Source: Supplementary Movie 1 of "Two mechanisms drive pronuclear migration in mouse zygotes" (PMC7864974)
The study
The authors inject mRNAs for fluorescent markers into unfertilised mouse eggs, fertilise them in vitro, and film the living zygotes by confocal microscopy. They ask how the male and female pronuclei, the separate nuclei that enclose the paternal and maternal chromosomes, change position inside the fertilised egg, and test what the cytoskeleton does in this.

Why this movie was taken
It is the basic description of an unperturbed zygote, with no drug or inhibitor. H2B-mCherry (magenta) marks DNA, including that of any polar body, and MyrGFP (white) marks the cell surface. Single panel. In the matching figure, DNA is a projection of 28 sections 3 µm apart and the surface is one equatorial section; this movie is probably shown the same way. Frames are 15 min apart; the printed clock runs from -1.00 h to 14.75 h, with 0 h set at pronuclear formation. Scale bar 10 µm. Male and female DNA are not labelled in the frames shown.

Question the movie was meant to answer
Where is the DNA within the zygote over time, and how does its position relative to the cell surface and centre change?

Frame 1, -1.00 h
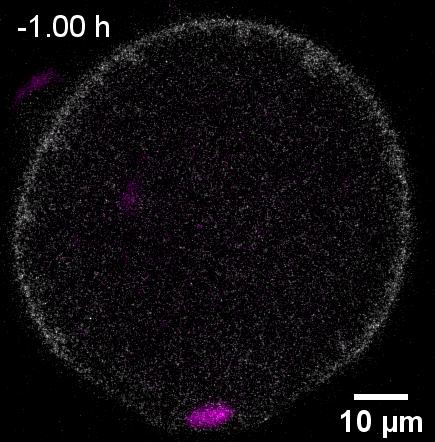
This is a mouse egg about 70 µm across, shortly after fertilisation, with maternal and paternal chromatin sharing one cytoplasm but not yet in pronuclei. Normally sperm entry triggers the end of meiosis II: half the maternal chromatids leave in the second polar body and the rest stay near the cortex, while the sperm chromatin decondenses at its entry site, often within a bulging fertilisation cone. Each set then gains its own envelope, and in mouse zygotes both pronuclei move inward along actin and microtubules. This unperturbed zygote provides the baseline for that movement.

One hour before pronuclear formation, the brightest H2B-mCherry mass is compact and lies at the extreme edge of the egg, within a broad bulge. The MyrGFP outline is weak over this bulge, as might be expected of cone membrane poor in microvilli, so this is probably paternal chromatin in a fertilisation cone; a forming polar body is the alternative. A flattened mass outside the egg is probably polar body DNA. A fainter patch appears inside the outline but off centre; it may be the maternal set, though in projection it could lie near the upper or lower cortex. No DNA sits at the centre, and parental identity needs later frames.

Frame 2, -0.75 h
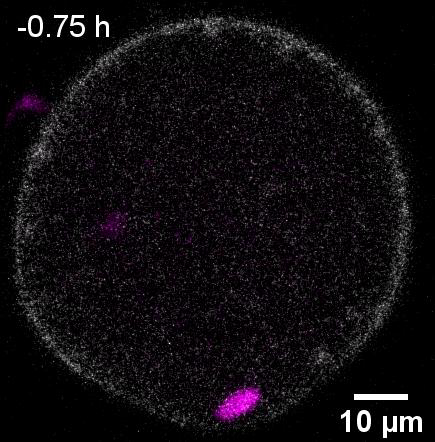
The zygote has not yet carried its DNA to the centre; most of this interval's motion looks like the whole egg turning. The bright H2B-mCherry mass shifts about 5 to 6 µm, mainly along the cortex, while the outer polar body DNA and patches of the MyrGFP surface shift in the same rotational sense, by very roughly 5 to 10°. The egg is probably rolling inside its zona pellucida.

The bright chromatin still lies against the cortex, turned more obliquely, and the broad bulge persists over it. Its centre sits perhaps 1 to 2 µm deeper, which tilt of the egg could explain, so neither cone flattening nor inward transport is shown. Its H2B-mCherry is brighter, while the inner patch stays faint. If this is paternal chromatin, it may be loading egg-supplied histones after losing protamines, although a change in orientation or detection could contribute. The inner patch, perhaps maternal, moves more than simple in-plane rotation predicts, so tilting or its own drift is possible. Neither mass looks like a rounded pronucleus yet.

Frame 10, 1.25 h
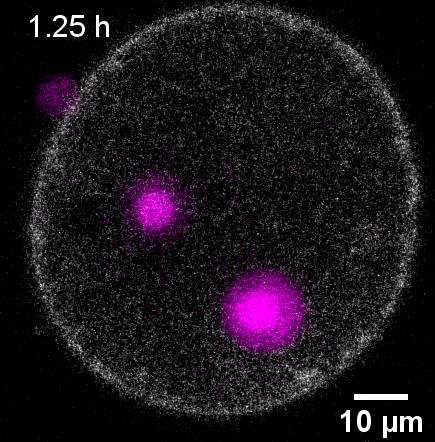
The zygote has formed two pronuclei and begun carrying them inward. Around 0 to 0.25 h both chromatin masses round up, then swell to about 15 and 12 µm, as expected once sealed envelopes import protein. The outer DNA also becomes a round nucleus by 0.50 h, suggesting a second polar body responding to the same cell-cycle exit.

The larger nucleus arose from the cortical mass, so it is very likely paternal; the smaller, on the polar-body side, is probably maternal. The cone still protrudes at 0 h and is largely gone at 0.25 h, when the male has moved about 4 µm but still abuts the cortex. It then jumps another 8 µm by 0.50 h and slows, ending 20 µm from the centre. So flattening is followed by a second push, probably from cortical actin. In a companion movie from the same study, a nocodazole-treated zygote's male jumps just as far, so intact microtubules seem unnecessary. The female's projected approach is only a few micrometres.

Inside each pronucleus, several bright H2B-mCherry bodies merge into one core within a fainter halo, in the female by 0.75 h and the male by 1.25 h. This resembles the fusion of small nucleolus precursor bodies known in mouse pronuclei (PMC6101414), with chromatin gathered at them.

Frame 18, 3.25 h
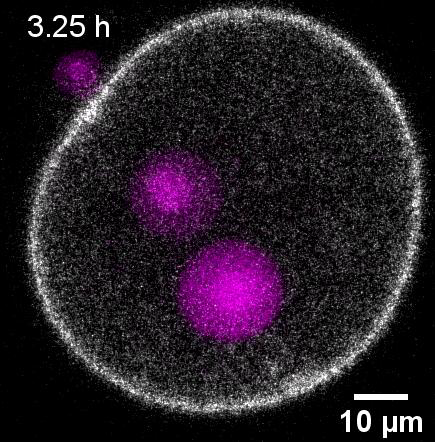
The zygote is now slowly bringing its pronuclei inward while both grow. The male closes from about 20 to 15 µm from the centre over 2 h, far slower than its early jump, and the female from about 13 to 10 µm. Whole-egg rotation of roughly 8°, shown by the polar body, explains some sideways motion but not this approach. The steady pace fits microtubule-based transport, perhaps with actin, though neither is labelled; in a companion movie of another zygote, the microtubule network is sparse at pronuclear formation and thickens over these hours.

Nuclear import probably drives the swelling to about 19 µm (male) and 17 µm (female), roughly doubling each volume. With 7 to 8 µm of centre-to-centre approach, this leaves a projected gap of only 2 to 3 µm.

A single compact H2B-mCherry core stands out in each pronucleus until about 2.75 h. From 3.0 h both cores begin to fade into a brightening halo, nearly together, although the female's is still prominent at 3.25 h. Chromatin is probably loosening from around a nucleolus precursor body, perhaps approaching S phase; the shared onset suggests a cytoplasmic cue. Rising MyrGFP at the surface probably reflects continued translation of the injected mRNA.

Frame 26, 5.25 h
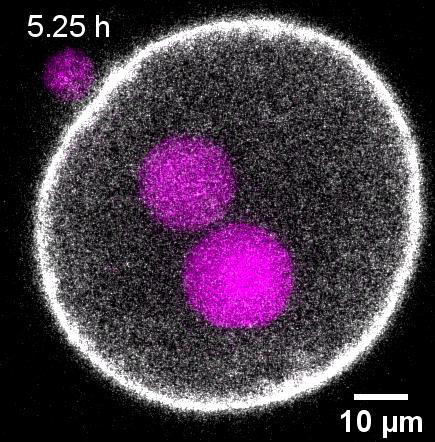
The zygote has brought its two pronuclei together and is shifting the pair toward its centre. The male moves from about 15 to 11 µm from the centre, fastest between 3.5 and 4 h. The female stays about 10 µm away but travels roughly 3 µm in nearly the same direction, mostly sideways relative to the centre. The polar body turns only 1 to 2°, so egg rolling cannot explain this. The midpoint between the pronuclei closes from about 7 to 4 µm. The male may be pushing the female, or a shared cytoskeletal force may move both; their edges nearly touch by about 4.75 h, but depth could hide a gap.

Growth slows to about 20 µm (male) and 18 µm (female). The compact H2B-mCherry cores fade into the surrounding nucleus by about 3.75 h in the male and 4.25 h in the female, so the female finishes only slightly later. By 5.25 h the male regains a brighter domain, off-centre, perhaps chromatin around a nucleolus precursor body. Overall brightening probably reflects continued synthesis and import, so it cannot by itself report DNA replication.

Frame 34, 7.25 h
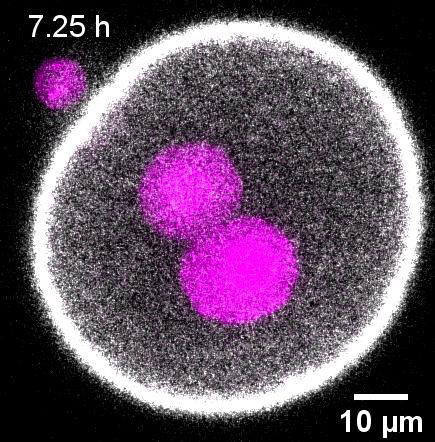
The zygote now moves its pronuclei mainly toward each other, with little further travel of the pair. Centre-to-centre distance falls gradually from about 20 to 16.5 µm, and each closes by roughly 1.5 to 2 µm on the egg's centre, so their midpoint stays about 3 to 4 µm off it. The polar body turns only about 2 to 3°, so egg rolling does not explain the convergence.

Slight growth to roughly 19 µm (female) and 21 to 22 µm (male) makes the outlines overlap. Their envelopes may be flattening against each other, but in projection one may lie partly above the other. Slow residual cytoskeletal forces probably keep pressing them together.

H2B-mCherry rises strongly in both, consistent with continued synthesis and import; S phase is likely but unreported by this marker. The rise is uneven: the male's off-centre bright domain strengthens, and a weaker one appears in the female by about 6 to 7 h. These probably mark chromatin gathered around nucleolus precursor bodies, as known in mouse zygotes (PMC8321678), until display saturation flattens them. The thicker-looking MyrGFP rim probably reflects reporter accumulation and display saturation, not a thicker cortex. Faint H2B signal beneath the polar body remains unexplained, perhaps out-of-focus polar body material.

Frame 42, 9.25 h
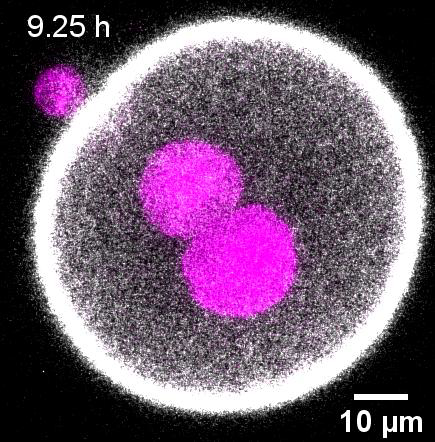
The zygote is largely holding its pronuclei in place now, as transport slows almost to a halt with the pair straddling the egg's centre. The male moves only about 1.5 µm inward over 2 h, gradually, while the female shifts by no more than about 0.5 µm, roughly within measurement error. Both now lie about 8.5 µm from the centre, 16 µm apart, with their midpoint still about 3 µm off it. The polar body turns only about 2°, too little to explain the male's approach.

This plateau suggests that centring forces are close to balanced, or that contact between the two large nuclei blocks further approach; neither the cytoskeleton nor the envelopes are labelled. The pronuclei remain two distinct domains, as expected in mouse, where they do not fuse before mitosis.

Their diameters barely change, so swelling has nearly stopped. H2B-mCherry still rises and looks more even across the female, consistent with continued import, though display saturation can hide remaining texture. Neither shows chromosome condensation, so the zygote is probably still in interphase.

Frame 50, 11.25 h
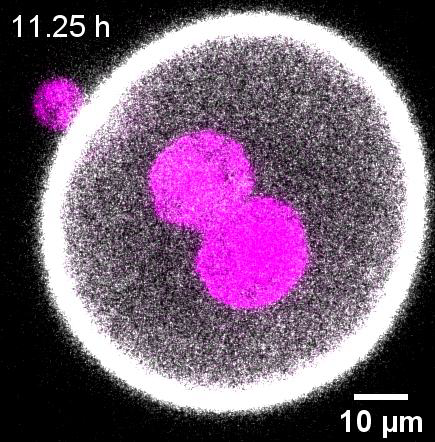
The zygote still keeps its pronuclei as an abutting pair and seems to nudge that pair closer to its centre. The male and female remain about 16 µm apart, each roughly 8.5 µm from the centre, but their midpoint drifts from about 3 to 2 µm off it. That change is close to measurement error. The polar body turns by about 5°, while the male-female axis turns only 1 to 2°. Rotation about the centre could not produce the drift, so weak cytoskeletal centring of the pair as one unit is the likeliest cause, if the drift is real.

Pronuclear swelling has stopped, at about 19 µm (female) and 21 µm (male). By 11.00 to 11.25 h the female's outline looks less smooth, and at 11.25 h small H2B-mCherry-poor pockets appear in the female and more faintly near the male's edge. These may mark early chromatin condensation before mitosis, though nucleoli or noise are alternatives. Both nuclei remain compact, distinct domains, with no visible sign of envelope breakdown.

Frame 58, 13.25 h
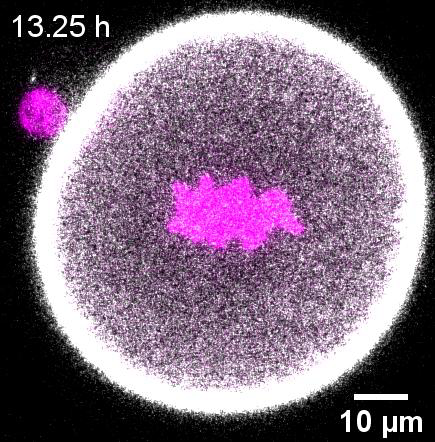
The zygote has entered its first mitosis, bringing the parental chromosomes onto one plate-like array at its centre. The hollows seen at 11.25 h become clearer in the male by 11.50 h, supporting chromatin condensation. At 11.75 h the male's outline is already notched and lobed while the female is still mostly round, so the male seems slightly ahead. By 12.00 h both have collapsed into lobed clusters and cytoplasmic H2B-mCherry nearly doubles in one interval, as expected if envelope breakdown released unbound histone. The polar body nucleus stays round.

The clusters are still distinguishable at 12.00 h, about 13 µm apart, so the genomes met without a fused pronucleus. They merge in projection by 12.50 h, then form a jagged band about 25 by 14 µm by 13.00 h. Its axis lies roughly 50° from the old male-female axis, with most of the turn between 12.50 and 12.75 h, while the polar body turns only 3 to 4°, so egg rolling cannot explain this. Spindle microtubules are probably gathering and reorienting the chromosomes: in other mouse zygotes nocodazole prevents the merging (PMC4725770), and two initially separate spindles form (PMC8563290). The array lies within about 1 µm of the centre, and no anaphase is visible.

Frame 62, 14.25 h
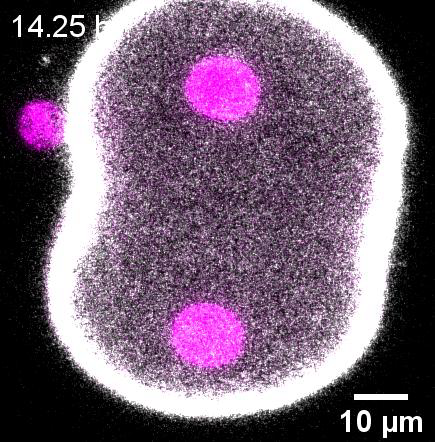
The zygote has completed anaphase and started to cleave, sending its centrally gathered DNA to opposite halves. The jagged metaphase array persists through 13.50 h, shorter and more squared. By 13.75 h two irregular sets lie about 27 µm apart, separated across the old plate, so each set probably carries both maternal and paternal chromatids. Separation reaches about 41 µm by 14.00 h and 46 µm by 14.25 h, fast and then much slower. Spindle elongation probably drives the fast phase, while reshaping of the dividing cell may contribute to the slow one.

The cell lengthens along this axis by 14.00 h, then indents on both flanks between the sets at 14.25 h, more deeply on the polar-body side. An actomyosin ring positioned by the unlabelled spindle midzone probably drives this furrow, which is still shallow, leaving the cytoplasm continuous. Both sets compact and round up by 14.00 h, to about 11.5 µm, then swell to about 14 µm with smooth edges by 14.25 h, suggesting that envelopes have re-formed and import has resumed. The polar body nucleus stays round and undivided.

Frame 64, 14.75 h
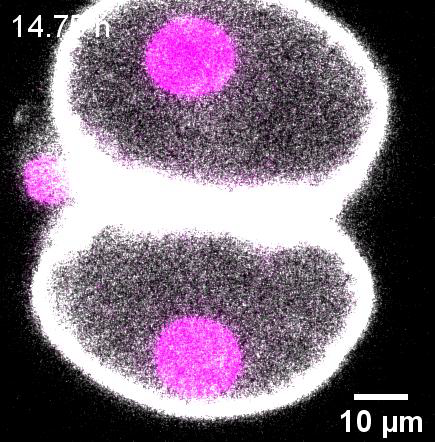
The zygote has cleaved into two apparent blastomeres, each holding one nucleus. The furrow cuts in from both flanks, narrowing the cytoplasmic neck from about 50 to 30 µm by 14.50 h. By 14.75 h a continuous MyrGFP band crosses the section, probably two closely apposed membranes made thick-looking by saturation and tilt. An actomyosin ring probably drove this closure; a fine midbody bridge would be hidden, so abscission is unproven.

The nuclei swell from about 14 to 16 µm, a gain of roughly 60% in volume, while the cytoplasmic H2B-mCherry haze falls by about 40%, which supports resumed import into interphase nuclei. They separate further, from 46 to 52 and then 56 µm, now at a steady slow pace as the furrow closes, so cell reshaping may carry them. Both lie away from the new interface.

The polar body shifts about 10 µm into the cleft. The internuclear axis turns only about 5° in the same sense, so furrow-directed surface movement probably carried it, rather than rolling alone.

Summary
The mouse zygote keeps its parental genomes in separate pronuclei, brings these together near its centre, then unites the chromosomes at mitosis. At -1 h, the probable paternal chromatin lies at the cortex in a bulge resembling a fertilisation cone, with a fainter, probably maternal, patch inside. Both masses round up by 0 to 0.25 h, as expected when envelopes form and import begins. The male moves about 4 µm as the cone flattens by 0.25 h, jumps another 8 µm by 0.50 h, then travels slowly. The pronuclei swell to about 19 to 22 µm, abut by about 5 to 7 h and nearly stop by 9 h. Cortical actin probably launches the male, with microtubules and actin carrying both, but none is labelled here. Condensation begins by about 11.25 h; the pronuclei collapse into separate clusters by 12.00 h, the male slightly first, and form one central array by 13.00 to 13.25 h. Anaphase occurs by 13.75 h and a furrow appears at 14.25 h. By 14.75 h two apparent blastomeres each hold a round nucleus, although abscission is unproven.

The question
The movie answers this clearly in projection, but only partly in three dimensions. The male DNA starts about 36 µm from the centre, at the surface (-1.00 h), and reaches about 20 µm at 1.25 h, 15 at 3.25 h, 9 to 10 at 7.25 h and 8 to 9 at 9.25 h. The female appears to start about 16 µm off and also reaches about 8.5 to 9 µm. The pronuclei therefore straddle the centre, their midpoint 2 to 3 µm away, until the metaphase array lies within about 1 µm (13.25 h). Division then sends DNA outward toward opposite cortices (14.75 h). Polar body DNA stays outside. Depth is hidden, parental identity is inferred, and one unperturbed zygote cannot identify the forces.

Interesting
The male's jump is more than tenfold faster than its later travel, and its larger step comes after the cone has flattened. The collapsing cortex may start the push and cortical actin extend it. Companion movies fit this: the jump persists in a nocodazole-treated zygote, and F-actin is enriched at the cortex behind another zygote's male pronucleus. I am fairly sure of the timing, less of the cause. Faster imaging of F-actin and myosin, with local inhibition or ablation at the cone, would test it.

Bright H2B-mCherry bodies in each pronucleus merge into one core, and both cores start to fade at about 3 h, finishing by about 3.75 h in the male and 4.25 h in the female. This near-synchrony, in nuclei of different size and origin, suggests a shared cytoplasmic cue. The cores may be chromatin around nucleolus precursor bodies, which fuse in mouse pronuclei (PMC6101414). I am moderately sure, given one zygote and a partly saturated male core. Replication labelling and a nucleolus precursor body marker would test this.

The metaphase plate lies about 50° from the male-female axis, so cleavage does not follow the interface between pronuclei. The polar body, also off the future plane, ends in the cleft. Spindle assembly may reset the division axis, while furrow-directed surface flow carries the polar body. I am fairly confident of both movements in projection. Three-dimensional spindle imaging and tracking of surface beads across many zygotes would test this.

